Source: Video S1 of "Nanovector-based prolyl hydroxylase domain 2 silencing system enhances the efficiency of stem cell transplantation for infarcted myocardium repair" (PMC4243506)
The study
The authors make arginine-terminated generation 4 poly(amidoamine) nanoparticles (Arg-G4) to carry siRNA against the oxygen-sensing gene PHD2 into mesenchymal stem cells (MSCs). They test the carrier in culture, then test the treated cells as grafts in a mouse model of myocardial infarction.

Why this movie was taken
It is the non-transfected control, to be compared with a second movie of cells given Arg-G4-siRNA complexes. The cells are primary MSCs from the bone marrow of 8-week-old male C57/BL6 mice, passaged no more than five times and grown on 6-well plates. They were filmed in a Cell-IQ live-cell system by phase contrast with a 10× objective; there is no fluorescent marker. It is a single grey panel with a Cell-IQ logo at lower right; faint licence text overlaps the top of the first frame. Images were captured every 5 min during 48 h, but the exact time covered by this file and the interval between its frames are not stated. No clock or scale bar is visible in the frames supplied.

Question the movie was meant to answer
How do untreated MSCs behave over time in culture, in shape, movement, division and death, as a reference for transfected cells?

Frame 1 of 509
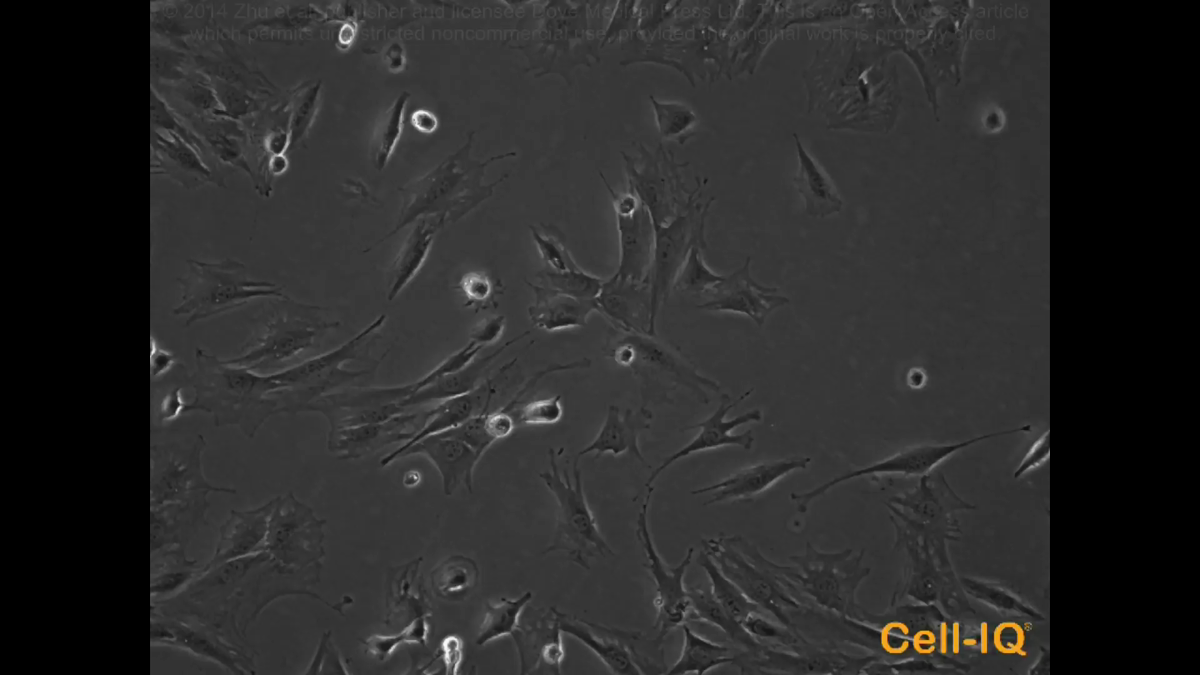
These mouse bone-marrow stromal cells live by gripping the plate. In adherent cells like these, integrin adhesions anchor actin bundles, actin polymerisation pushes the leading edge outward, and myosin contraction pulls the rear along. Before mitosis such cells usually dismantle most adhesions, round up, divide and respread; dying cells also round up, but then bleb, shrink or detach. The film sets this baseline without carrier or siRNA, so that any slowing, rounding or death in the Arg-G4-siRNA movie can be judged against it.

At the start the culture is well attached but subconfluent, with clusters separated by bare plate where cells can migrate and divide. Most cells are thin and phase-dark, which means they are firmly spread, and nuclei with dark nucleoli show through the flattest ones. Their shapes vary: broad cells have ragged, spiky margins, while spindle cells carry long processes, one stretched between a fine tip and a small splayed foot, suggesting polarity and tension along its axis. Neighbours in the larger groups lie roughly parallel.

A minority are round and phase-bright, so thick and weakly spread. They could be mitotic, dying or loosely attached cells, and the smallest might be debris or residual haematopoietic cells; only their later behaviour can decide.

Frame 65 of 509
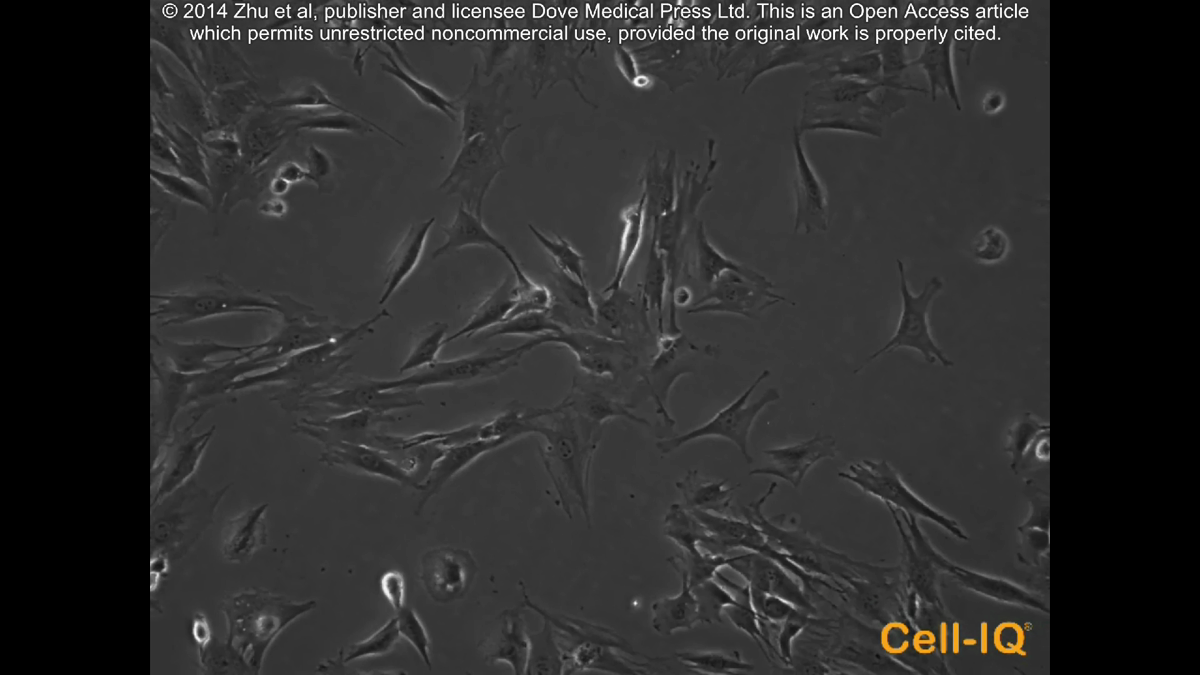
The untreated MSCs are cycling and crawling, with no sign of a general loss of adhesion. One of the round, bright cells left undecided earlier was probably mitotic: it became a tight pair, and spindle-shaped cells, presumably its flattening daughters, soon lay there. Other bright doublets appeared elsewhere, one where a spread triangular cell had been, as expected if cells release adhesions to divide.

A star-shaped cell moved steadily about two body lengths into bare plate, still spread and reshaping its protrusions. Probably Rac-driven actin growth at its front and myosin contraction at its rear alternate as adhesions turn over. Elsewhere, a cell trails a long process to the central cluster, so contacts are being remade.

Other round cells neither divided nor spread. One stays haloed by a thin skirt; another grew irregular and granular among its neighbours. They may be dying or non-MSC cells, so roundness alone is a poor measure of division or toxicity.

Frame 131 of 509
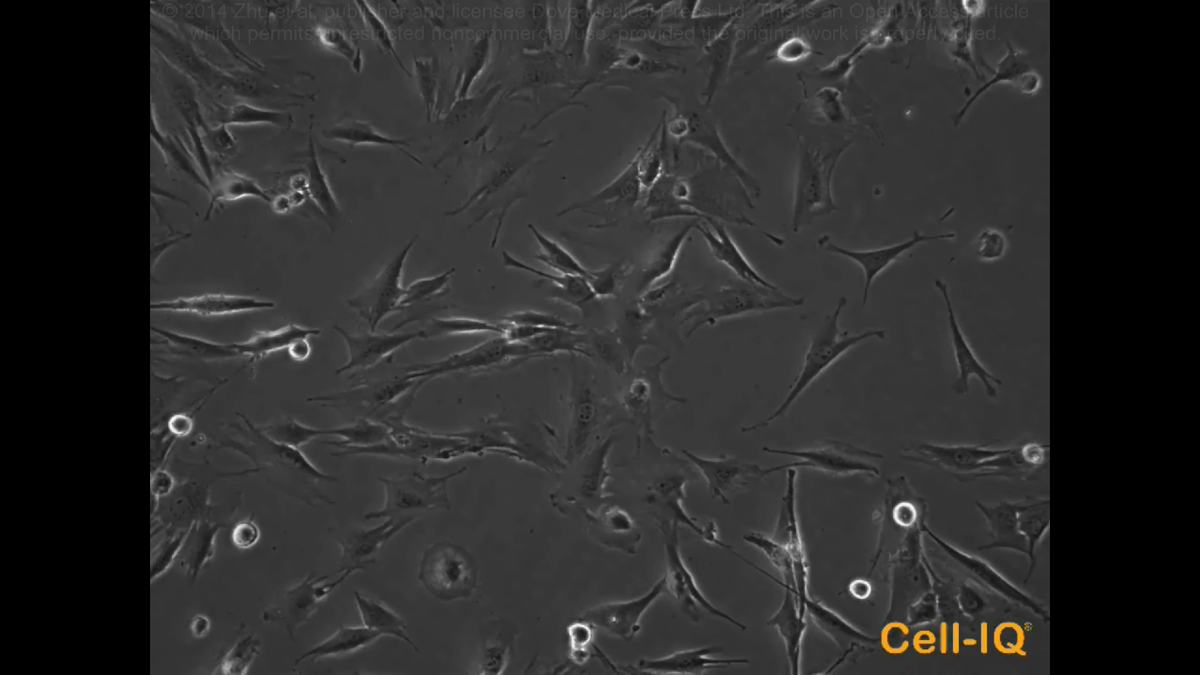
The untreated MSCs keep dividing and migrating, and one division can now be followed from start to finish. The star-shaped migrant stretched and narrowed, leaving a long trailing process, then became a bright sphere by frame 90, cleaved by 97 and had two flattening daughters by 108, which crawled apart as slim, branched cells. Rounding probably reflects mitotic adhesion loss, which Cdk1 drives in other cells (PMC9106588), plus cortical tension; once Cdk1 activity falls, adhesions can reassemble, so motility returns soon after cytokinesis.

Other rounding did not end this way. A long cell in the lower cluster contracted into two bright lobes that became one sphere by frame 89, and it has stayed whole for longer than the migrant's whole division; a second rounded pair nearby also became a single sphere. Furrow regression would explain both, but one daughter lying over the other could look the same. Some controls also appear to die: near the plate's lower left a sphere shrank and dulled, a granular cell contracted with dark blebs at its margin, and a spindle rounded slowly without dividing.

The lower cluster also loosened, its packed cells separating into stretched spindles, while the skirted round cell remained in place, undivided.

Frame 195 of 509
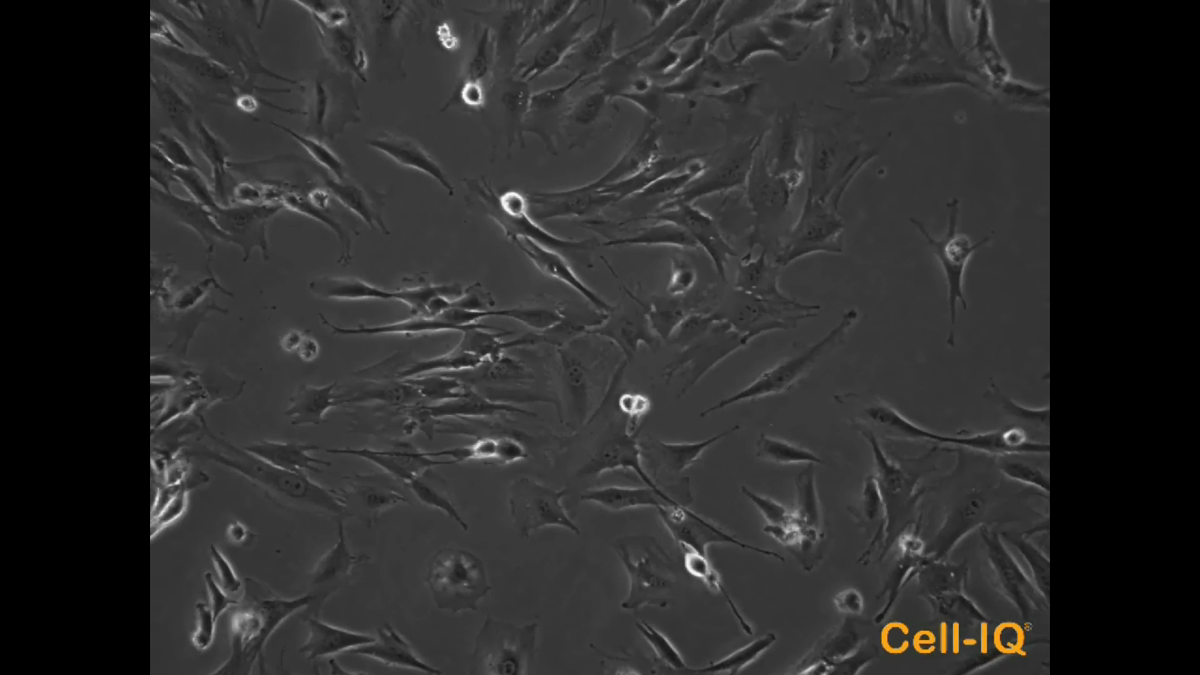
The untreated MSCs are still dividing, but some controls are also dying. At the front of the left-hand group, a triangular cell withdrew its long process and became a bright doublet on bare plate; broad and then slim spread cells lay there, probably its daughters. Another tight doublet now sits in the central cluster, and the upper part of the culture is more crowded.

Other spheres had a different fate. Both long-rounded cells of the lower cluster failed: the tethered one lost its smooth outline and became a granular body on its neighbours, while the isolated one visibly swelled, then turned dull and irregular. A rounded pair beside the left-hand group never respread and also lost its brightness, one member well before the other. Swelling and fading without spreading suggest leaking membranes and lost contents, so death now explains these better than slow mitosis. Since both lower-cluster cells had shown two lobes before, failed cytokinesis may have come first.

One slim daughter of the earlier migrant reached the round cell on the open plate, and a granular round body now moves with it. It may be carrying or engulfing a dying cell, as MSCs can elsewhere (PMC10349065); phase contrast cannot separate these. The skirted cell remains undivided.

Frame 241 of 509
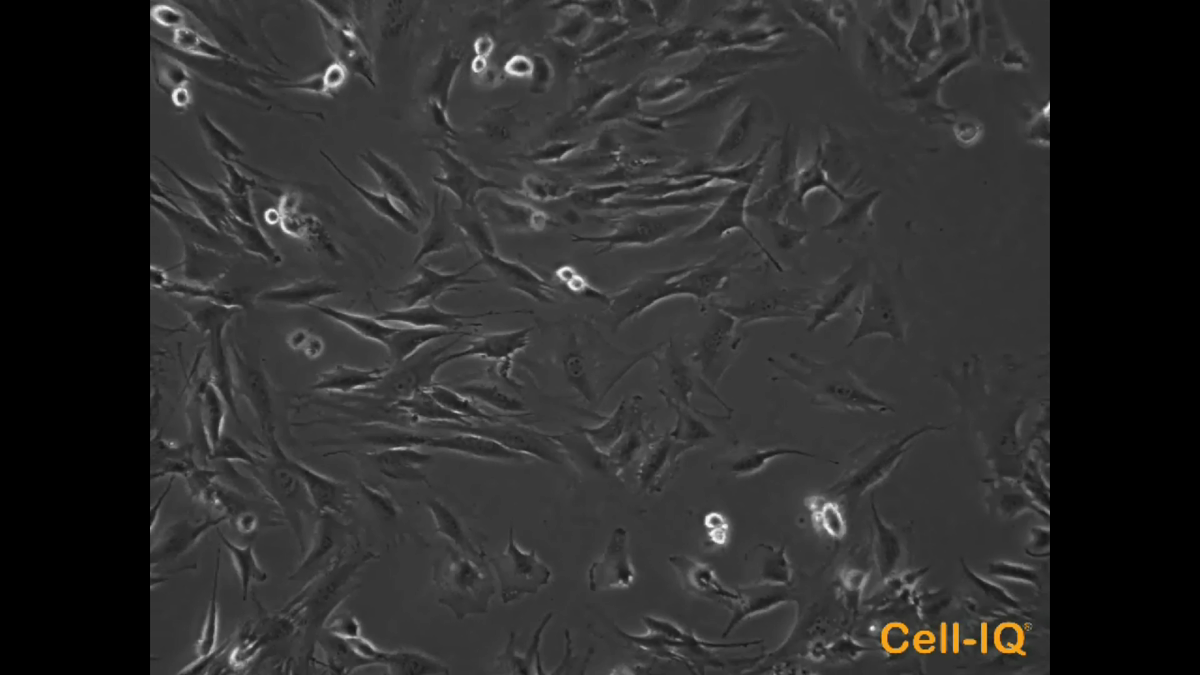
Division is the dominant event here, and these MSCs pass through it quickly. The doublet in the central cluster flattened soon after the previous frame. Beside it a spread cell then rounded into a bright body, broke up its outline and gave way to several slim, low cells, presumably including its daughters. Below, a spindle with a granular body on it rounded abruptly into a lobed bright doublet, so that burden apparently did not stop it rounding, though neither lobe has respread. Rapid rounding and respreading suggest that adhesion disassembly and reassembly are tightly tied to mitotic entry and exit.

The skirted cell neither divides nor detaches: it only broadens its scalloped skirt around the same thick, dark centre. Such a stable, non-migrating shape argues against dying, and it may be a residual macrophage-like cell rather than an MSC, though that is a guess. The dull pair by the left-hand group has not recovered, still consistent with death. The migrant carrying a granular body crawled on, but only a rounded body remains there: the carrier may have retracted or left it behind.

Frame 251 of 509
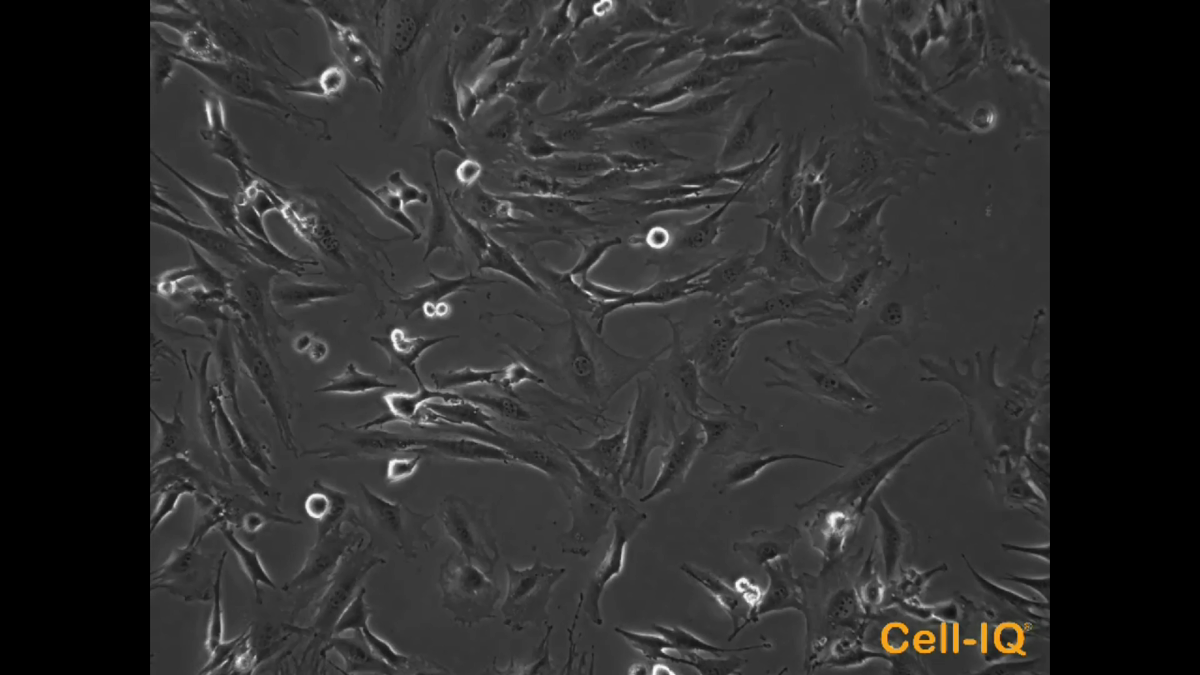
Mitosis comes in a burst here, and one cell runs the whole cycle of shape within this short interval. A spread cell on the right of the central cluster pulls in its feet, becomes a sphere, splits into a bright pair, and its presumed daughters are already low and elongated. A sphere arising among the spindles above and to the left does much the same, ending as a spiky, dark pair. Two others in the cluster rounded almost together and are now doublets; such neighbours may share recent ancestry, but that is a guess.

In the upper group a spindle has just shortened into a sphere, probably as its cortex stiffens and adhesions shrink. In other cells, thin retraction fibres and surviving adhesions guide respreading (PMC7614879).

Not every round cell follows this course: the dull pair stays unspread, and the burdened spindle's bright lobes below the cluster slump against a neighbouring cell without regaining a grip.

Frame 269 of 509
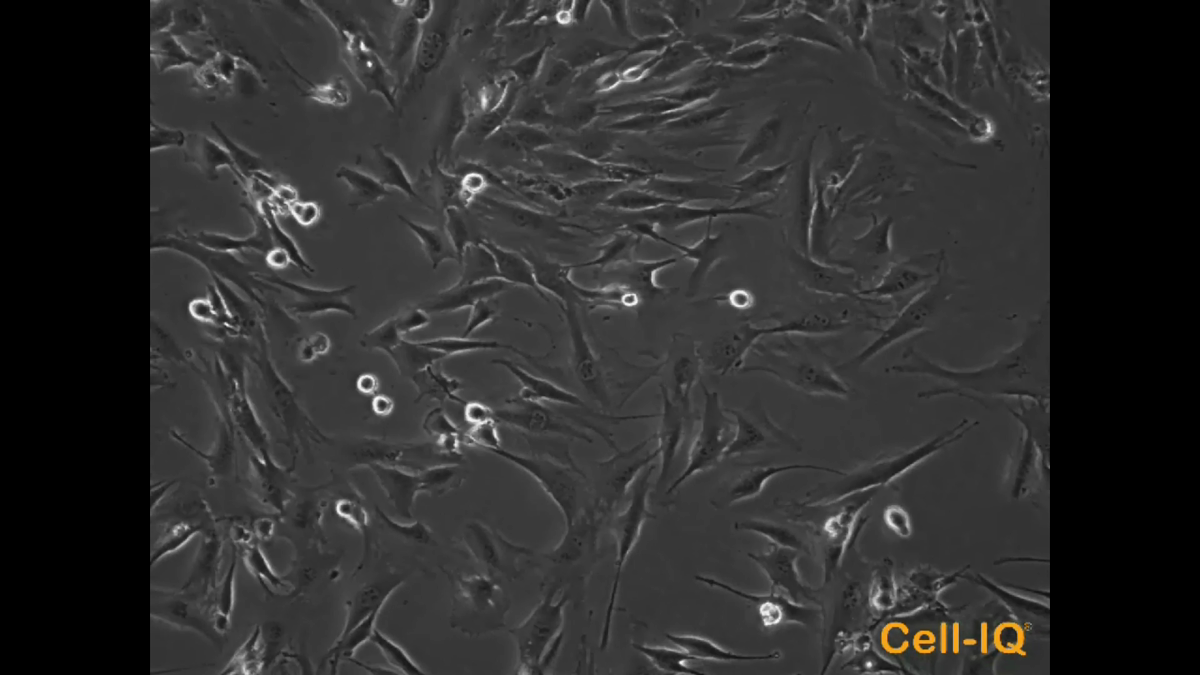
These MSCs continue the mitotic burst, and most rounded cells now regain their grip. The central-cluster doublet elongates and flattens, an angular bright cell below it splits and respreads, and isolated spheres at the lower left and beneath the upper group take the same route. Such quick exit is expected when falling Cdk1 activity lets cortical tension relax and integrin adhesions rebuild during cytokinesis.

New cells enter as these leave. In the left-hand group a large oval cell becomes two-lobed, probably beginning cytokinesis. Below the dull pair, a sphere stood beside a triangular cell; two spheres now replace them, so these could be daughters or two neighbours that rounded separately.

One sphere at the upper left stayed undivided while others finished dividing, then turned irregular and granular, suggesting delayed mitosis or death. The dull pair remains inert. The burdened spindle's lobed body below the cluster still has not respread, so that cell may have entered mitosis without producing daughters that can adhere.

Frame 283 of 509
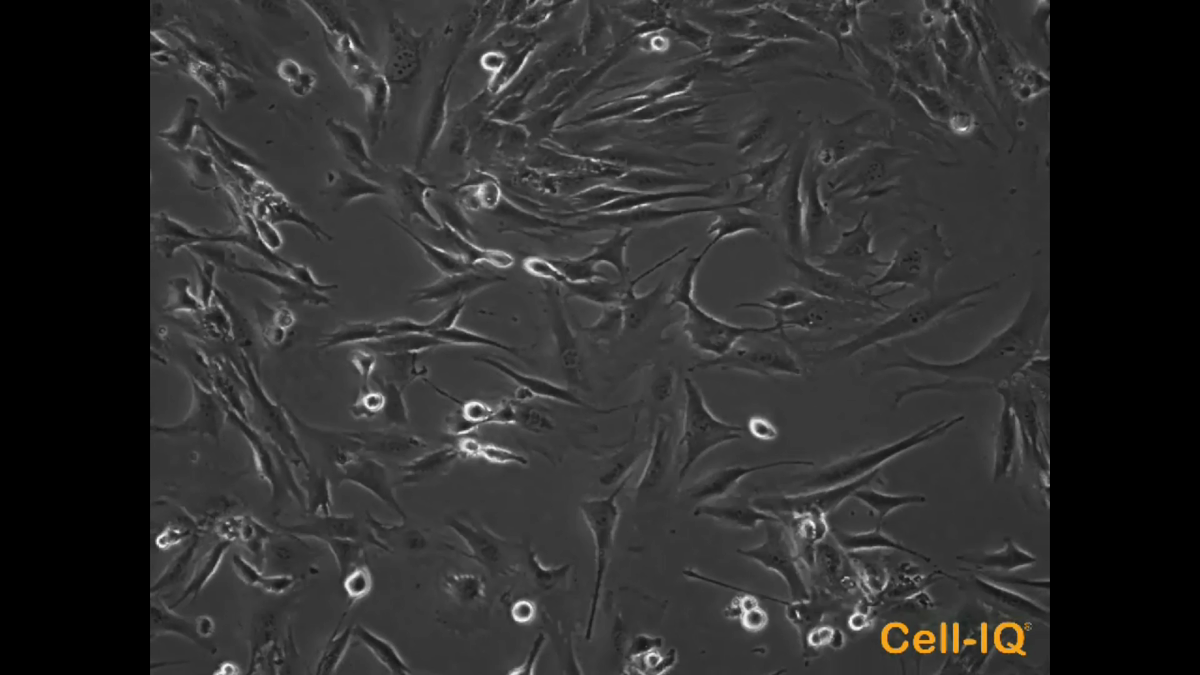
The MSCs keep turning over through mitosis, and at least six rounded cells finish dividing here. The isolated sphere on bare plate right of the central cluster pinches into a doublet and is soon low and elongated, while the oval cell at the lower right splits and leaves angular, spread cells. Below the upper group, a newly rounded cell divides and its daughters draw apart, their bodies still thick and bright but already tapering into processes. Probably myosin drives the cleavage furrow, then Rac-driven protrusion and new integrin adhesions pull the daughters apart.

The two spheres below the dull pair were neighbours, not daughters: the upper splits and begins to spread, while the lower stays whole. A bright lobed group in the central cluster likewise held more than one cell: one part divided and respread while its upper sphere stays round. The burdened spindle's body below is different, still two bright spheres beside granular fragments, with nothing respread.

Fresh spheres have appeared on the open plate. The dull pair is unchanged, and the granular upper-left cell is now a dim cluster of round bodies, favouring death over delayed mitosis.

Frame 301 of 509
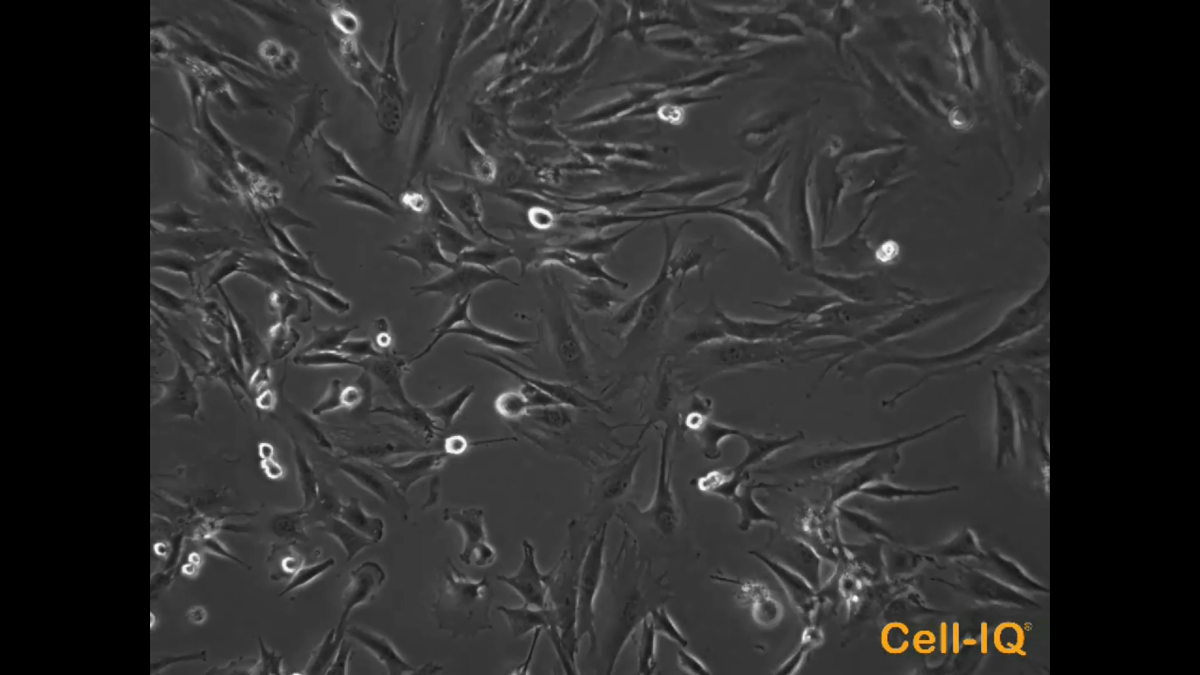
The burst of mitosis continues, and in these MSCs even the flattest shape is temporary. A broad, well-spread cell in the right-hand open area withdrew into a sphere and is now a bright pair. Right of the central cluster, the isolated sphere's daughters had already flattened when the neighbouring triangular cell rounded and divided in turn. Parallel spindles of the left-hand group also detach, round and split, so close alignment does not hold cells out of the cycle. A cell beside the dull pair also rounds and divides, while the pale pair itself stays unspread.

Other cells fail. The lobes left by the burdened spindle at the lower right swelled into a pale, dull sphere beside granular debris, suggesting lost membrane control and necrosis; that cell rounded but apparently produced no living daughters. At the edge of the open plate, a rounded cell pinched into two lobes, then by frame 296 was one round body trailing a long process, as if its furrow regressed or one sister respread unseen. The lower sphere once paired below the dull pair stays whole, and another left of the central cluster enlarges without dividing, consistent with mitotic delay or early death.

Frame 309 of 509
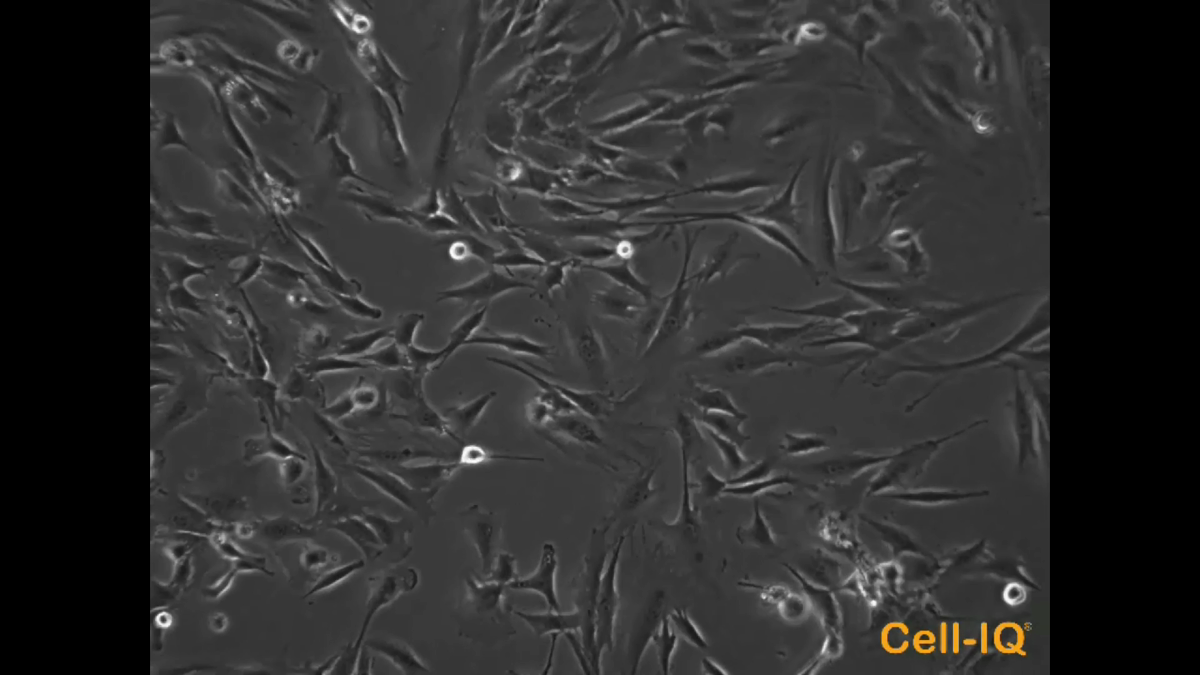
Mitotic exit outweighs entry in these MSCs over this interval: most of the bright pairs have lost their roundness and few new spheres replace them, so the burst may be easing. The pairs right of and below the central cluster, in the upper group and beside the left-hand group give way to low, angular cells. Sisters need not respread together: in the right-hand open area one had flattened while the other was still bright. Local differences in adhesion or inherited retraction fibres could cause that lag.

Entry has not stopped. A spiky cell at the lower edge of the upper group apparently rounded into a sphere still tethered to its neighbours, and another sphere appeared at the lower right.

The enlarged sphere left of the central cluster lost its smooth outline and became a granular, lobed body, now favouring death over mitotic delay. The swollen lower-right cell has not recovered. The sphere with a long process stays undivided, its fate open.

